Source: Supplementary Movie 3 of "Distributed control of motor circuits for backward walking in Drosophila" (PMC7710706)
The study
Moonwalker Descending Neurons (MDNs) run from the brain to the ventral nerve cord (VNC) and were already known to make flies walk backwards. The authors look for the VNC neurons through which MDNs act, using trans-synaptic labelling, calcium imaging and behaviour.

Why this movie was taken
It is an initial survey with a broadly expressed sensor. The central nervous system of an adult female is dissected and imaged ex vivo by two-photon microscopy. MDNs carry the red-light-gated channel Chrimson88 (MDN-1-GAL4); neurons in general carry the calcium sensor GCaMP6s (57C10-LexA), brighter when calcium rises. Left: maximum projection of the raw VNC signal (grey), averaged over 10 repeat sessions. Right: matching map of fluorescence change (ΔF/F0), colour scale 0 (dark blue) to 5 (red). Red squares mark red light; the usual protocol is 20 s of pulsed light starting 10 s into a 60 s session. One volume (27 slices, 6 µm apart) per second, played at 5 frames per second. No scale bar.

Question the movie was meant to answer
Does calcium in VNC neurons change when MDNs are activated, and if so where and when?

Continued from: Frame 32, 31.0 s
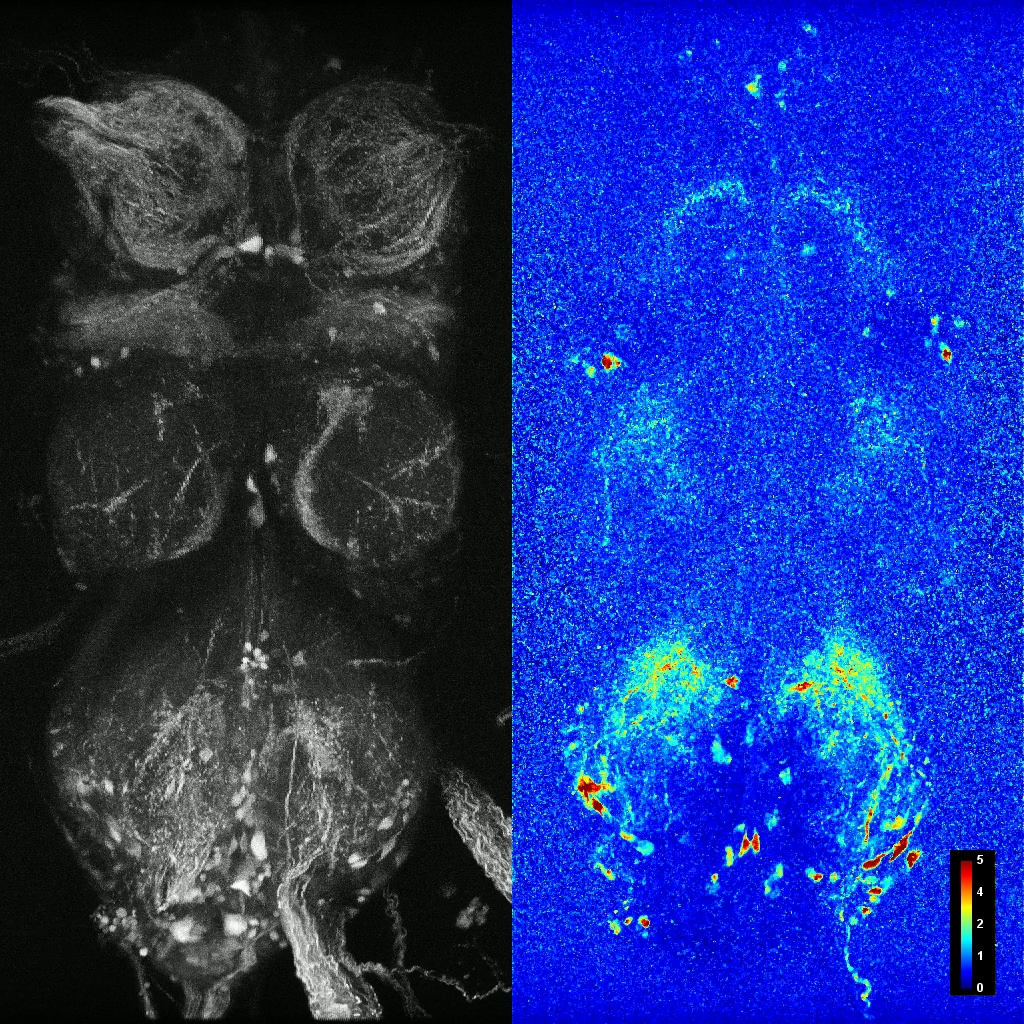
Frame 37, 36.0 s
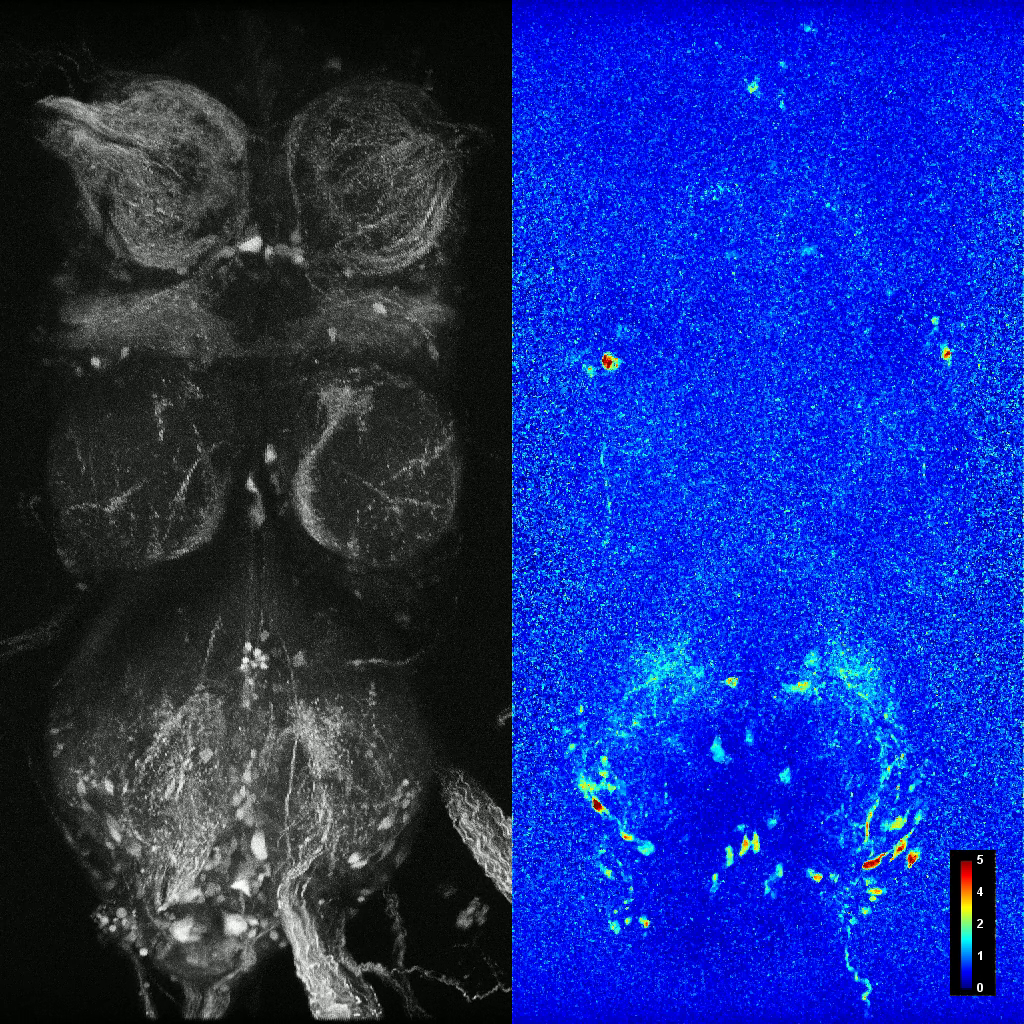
The recruited circuits are returning toward rest now that MDN drive has stopped, and the neuropil recovers sooner than most cell bodies. The anterior hind-leg neuropil falls smoothly from about 2-3 to 1-1.5 in ΔF/F0 by 36 s, losing half its signal in about 5 s. The weaker middle-leg patches and front-leg arcs sink almost into background.

Many somata outlast the neuropil. The main middle-leg soma and several lateral hind-neuromere somata remain near the top of the scale, where saturation can hide an early decline. Others are clearly recovering: the largest lateral soma on one side drops by 34 s while its immediate neighbour stays high, and the posterior midline pair also dims. A few lateral somata sit lower on the scale, at about 2-3, yet have been almost level since 16-20 s, under light and after it; a calcium sensor that is already fully bound would behave this way. Thin processes are not uniformly fast either, since the probable motor axon has dimmed only from about 2.2 to 1.8.

GCaMP6s in the fly nerve cord is reported to lose half its signal in about 1 s (PMC6197219), so a 5 s half-decay needs something more: slow clearance of a heavy calcium load, or firing that outlasts the light. The smooth fall gives no sign of self-sustaining activity but does not exclude some residual firing.

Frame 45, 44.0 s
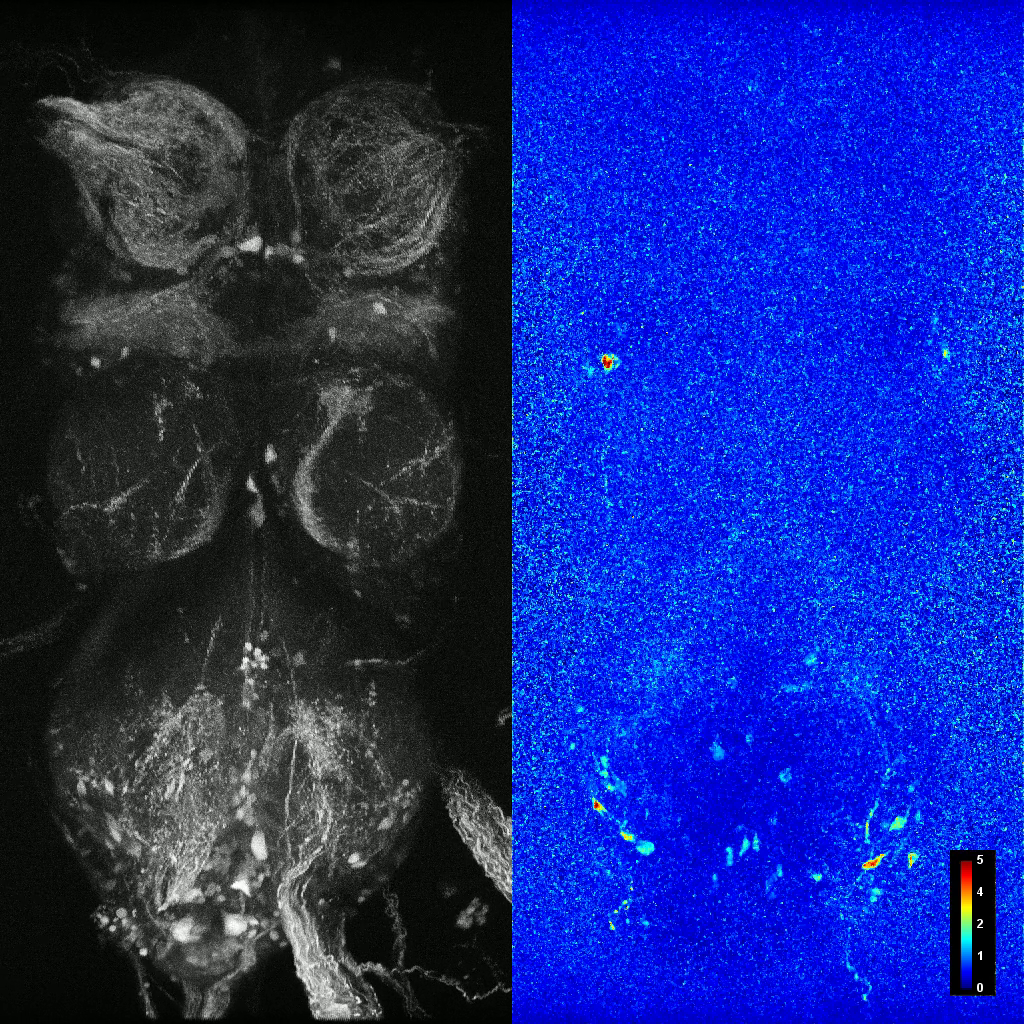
The leg circuits are nearly back at rest about 15 s after MDN drive ended, and what remains is mostly calcium in a few cell bodies. The anterior hind-leg neuropil fades smoothly from about 1-1.5 in ΔF/F0 to barely above background, and the front-leg arcs are no longer distinguishable. No second rise appears, so the network shows no rebound or renewed recruitment.

Somata recover at different speeds. The posterior midline pair falls from about 3 to 1.5-2 and many lateral hind-neuromere cells dim. The strongest lateral soma on each side has now left saturation but still averages 3-3.5, with a core near 4, while a round soma near one of them stays at about 2, as it has since the early part of the light. The middle-leg pair also diverges: one soma keeps a saturated core while its counterpart drops to about 2, perhaps because it started with less calcium.

Slow somatic clearance probably explains most of this tail, although 15 s is long for GCaMP6s decay alone. Firing in a few cells could persist without lighting up the neuropil; the probable motor axon has lost half its signal only about 12 s after the light and is still visible, so it does not settle this.

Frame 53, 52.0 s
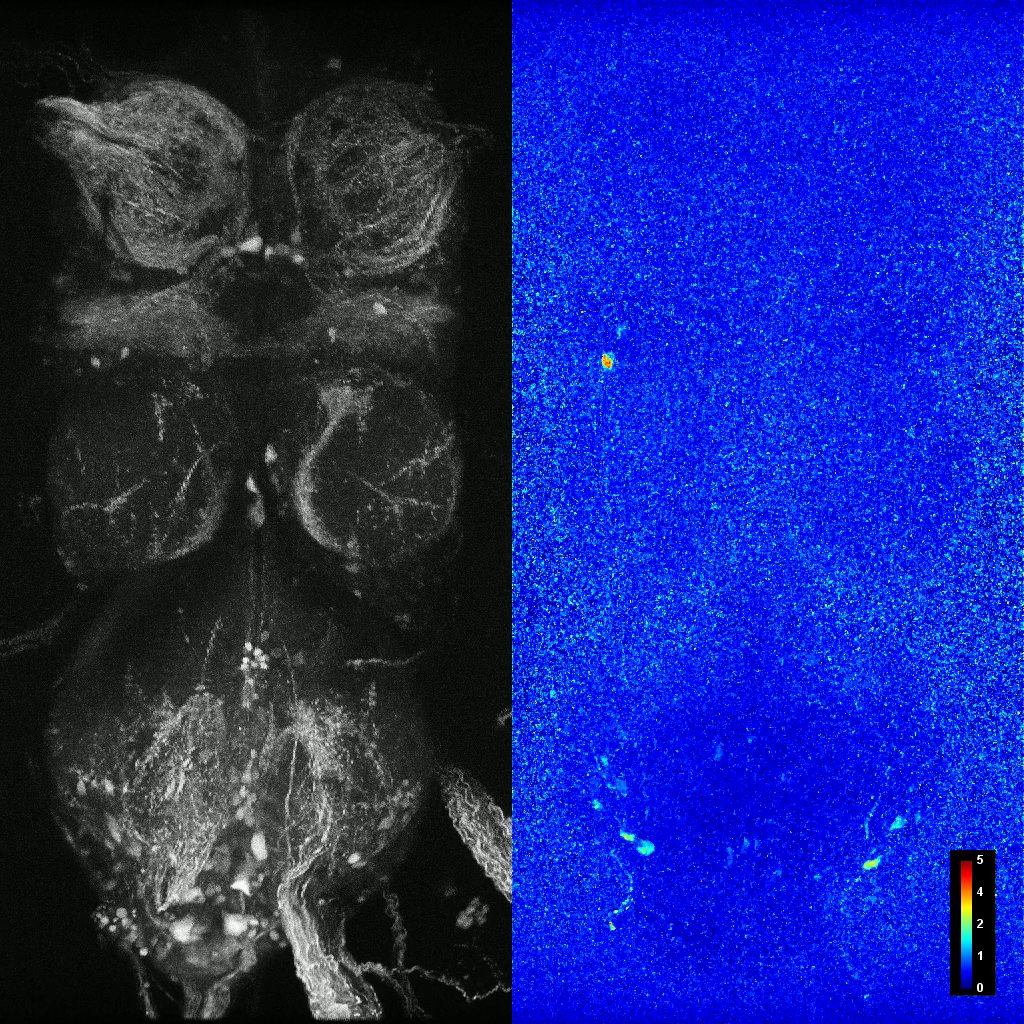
The leg circuits have essentially returned to rest: the anterior hind-leg neuropil and the probable motor axon fade into background by 52 s, and the posterior midline pair is faint. Because that axon dims smoothly without flaring again, there is no sign of renewed motor output after MDN drive.

The last calcium sits in a few cells that recover at their own rates. The main middle-leg soma finally leaves saturation, reaching about 3-4, while its counterpart is almost lost in background. In the hind neuromere, one lateral soma that had been saturated falls to about 1.5. Of two neighbours that began lower on the scale, one slips from about 3 to 2.5 and the round one does not change at all, at about 2. A lower ΔF/F0 need not mean less calcium, because a cell with a bright baseline reaches sensor saturation at a smaller ratio. The flat cell may therefore be the more heavily loaded one; slow extrusion or residual firing could also hold it up.

A fine beaded process at the posterior margin on one side also stays elevated. It may belong to a persistently loaded or still-active neuron, but its soma cannot be identified in this projection.

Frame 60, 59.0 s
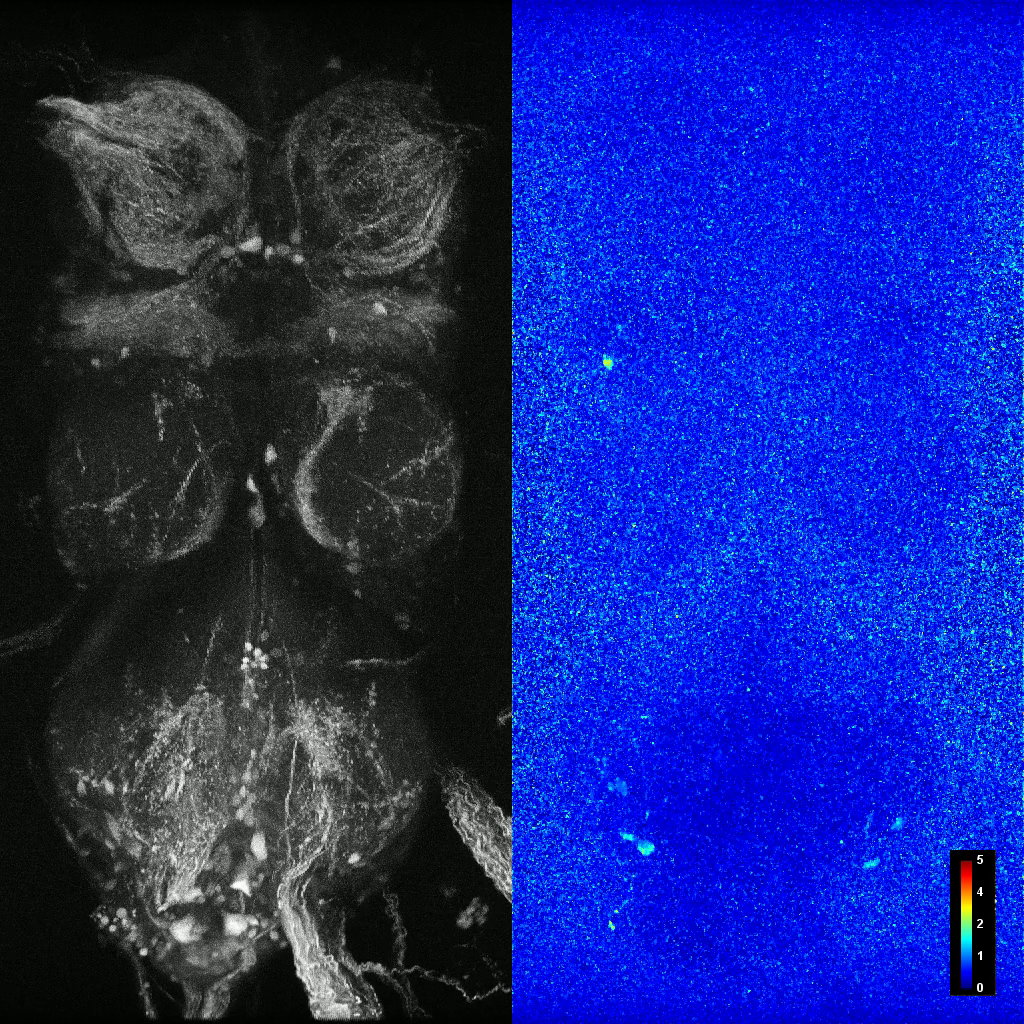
The last loaded cells keep clearing calcium, so by the end of the session the cord is almost back at rest. The main middle-leg soma drops from about 3-4 to 2-3 in ΔF/F0, and two lateral hind-neuromere somata, one on each side, dim to about 1.5. The round lateral soma remains at about 2, essentially the level it reached by 15-16 s, so 30 s without MDN drive has not lowered its signal. A saturated sensor could hide a fall in calcium there; a cell that no longer extrudes calcium well is another possibility. The beaded posterior process loses signal along its length, leaving mainly one bright bead, and the posterior midline pair is gone.

The other declines are gradual, with no renewed rise, which favours slow clearance over continued firing. Averaging ten sessions could, however, smooth out bursts that occur at different times.

Overall, MDN activation raises calcium most strongly in hind-leg circuits and more weakly in middle- and front-leg neuropils, during the light and for seconds afterwards. This map cannot separate direct MDN targets from neurons recruited through them; that needs cell-specific labelling.

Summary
MDNs carry the backward-walking command from the brain into the cord, where leg circuits presumably convert it into motor output. Driving them here recruits a patterned, mostly bilateral set of VNC neurons, strongest in the hind-leg neuromere. The cord is quiet from 0 to 9 s. As light comes on at 10 s, arbors in both lateral hind-leg neuropils respond, and by 11-15 s the anterior hind-leg neuropil averages about 2 in ΔF/F0 with hot spots of 3-4, with weaker arcs in the front-leg and patches in the middle-leg neuropils.

Neuropil calcium then nearly plateaus, while many lateral hind-neuromere somata keep loading, a probable motor axon becomes clear by 16-18 s, and paired somata beside the middle-leg neuropils, already rising from about 12-13 s, become strong. Light ends between 29 and 30 s. Hind-leg neuropil calcium halves in about 5 s and is near baseline by 44-52 s, without rebound; the axon takes about 12 s. A few somata are still elevated at 59 s. The smooth decay suggests activity that depends on continued MDN drive, followed by slow calcium clearance, though it is slower than the roughly 1 s half-decay reported for GCaMP6s in the fly cord (PMC6197219), so some firing after the light is possible.

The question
Yes: calcium rises in VNC neurons during MDN activation. The movie answers where and when clearly at the level of neuropils and somata, but only partly for identified neurons. Compare 9 s (rest), 10-15 s (onset), 23 s (sustained, mainly hind-leg response), 36 s (decay) and 59 s (near recovery). The diffuse rise during the light, present outside the tissue too and in the raw signal, is probably stray light; the slight rise at 9 s has no raw counterpart and is probably a baseline-calculation effect. Direct and relayed targets cannot be separated, MDN terminals may contribute, and one volume per second cannot order fast events. The hind-leg bias fits the connectome, where MDNs target hind-leg circuits strongly, with LBL40 among their top targets, yet also influence middle and front legs (PMC13384506). In the study's companion movies, sparsely labelled LBL40 and LUL130 also respond mainly in the hind neuromere, from the first lit volume. No Chrimson-free light control is shown. Quiet medial and abdominal regions may also hide responses, because high F0 compresses ΔF/F0 there, and inhibition would be hard to detect.

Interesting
1. One round lateral hind-neuromere soma reaches about 2 in ΔF/F0 by 15-16 s and stays there to 59 s, ignoring the end of the light, while neighbours load further and clear. The plateau is clear in raw brightness as well; its cause is uncertain. Sensor saturation, poor calcium extrusion or persistent firing would each fit. A lower-affinity sensor combined with patch recording after light-off would separate these.

2. A thin process in one hind-leg nerve is active from about 15 s to beyond 44 s and decays more slowly than the neuropil. It is probably a motor axon, meaning that MDN drive reaches motor output without leg feedback; a neuromodulatory efferent is possible. Confidence is moderate. Motor-neuron-specific GCaMP or nerve recording would test this.

3. Paired somata at the front edge of the middle-leg neuropils look late but start to climb within about 3 s of light onset, one side much faster than the other: about 20-22 s versus 29-31 s to approach the top of the scale. This favours slow integration or slow somatic calcium over late recruitment; a relay remains possible, with low confidence. Faster imaging with cell-specific drivers, and recordings during synaptic blockade, could decide.

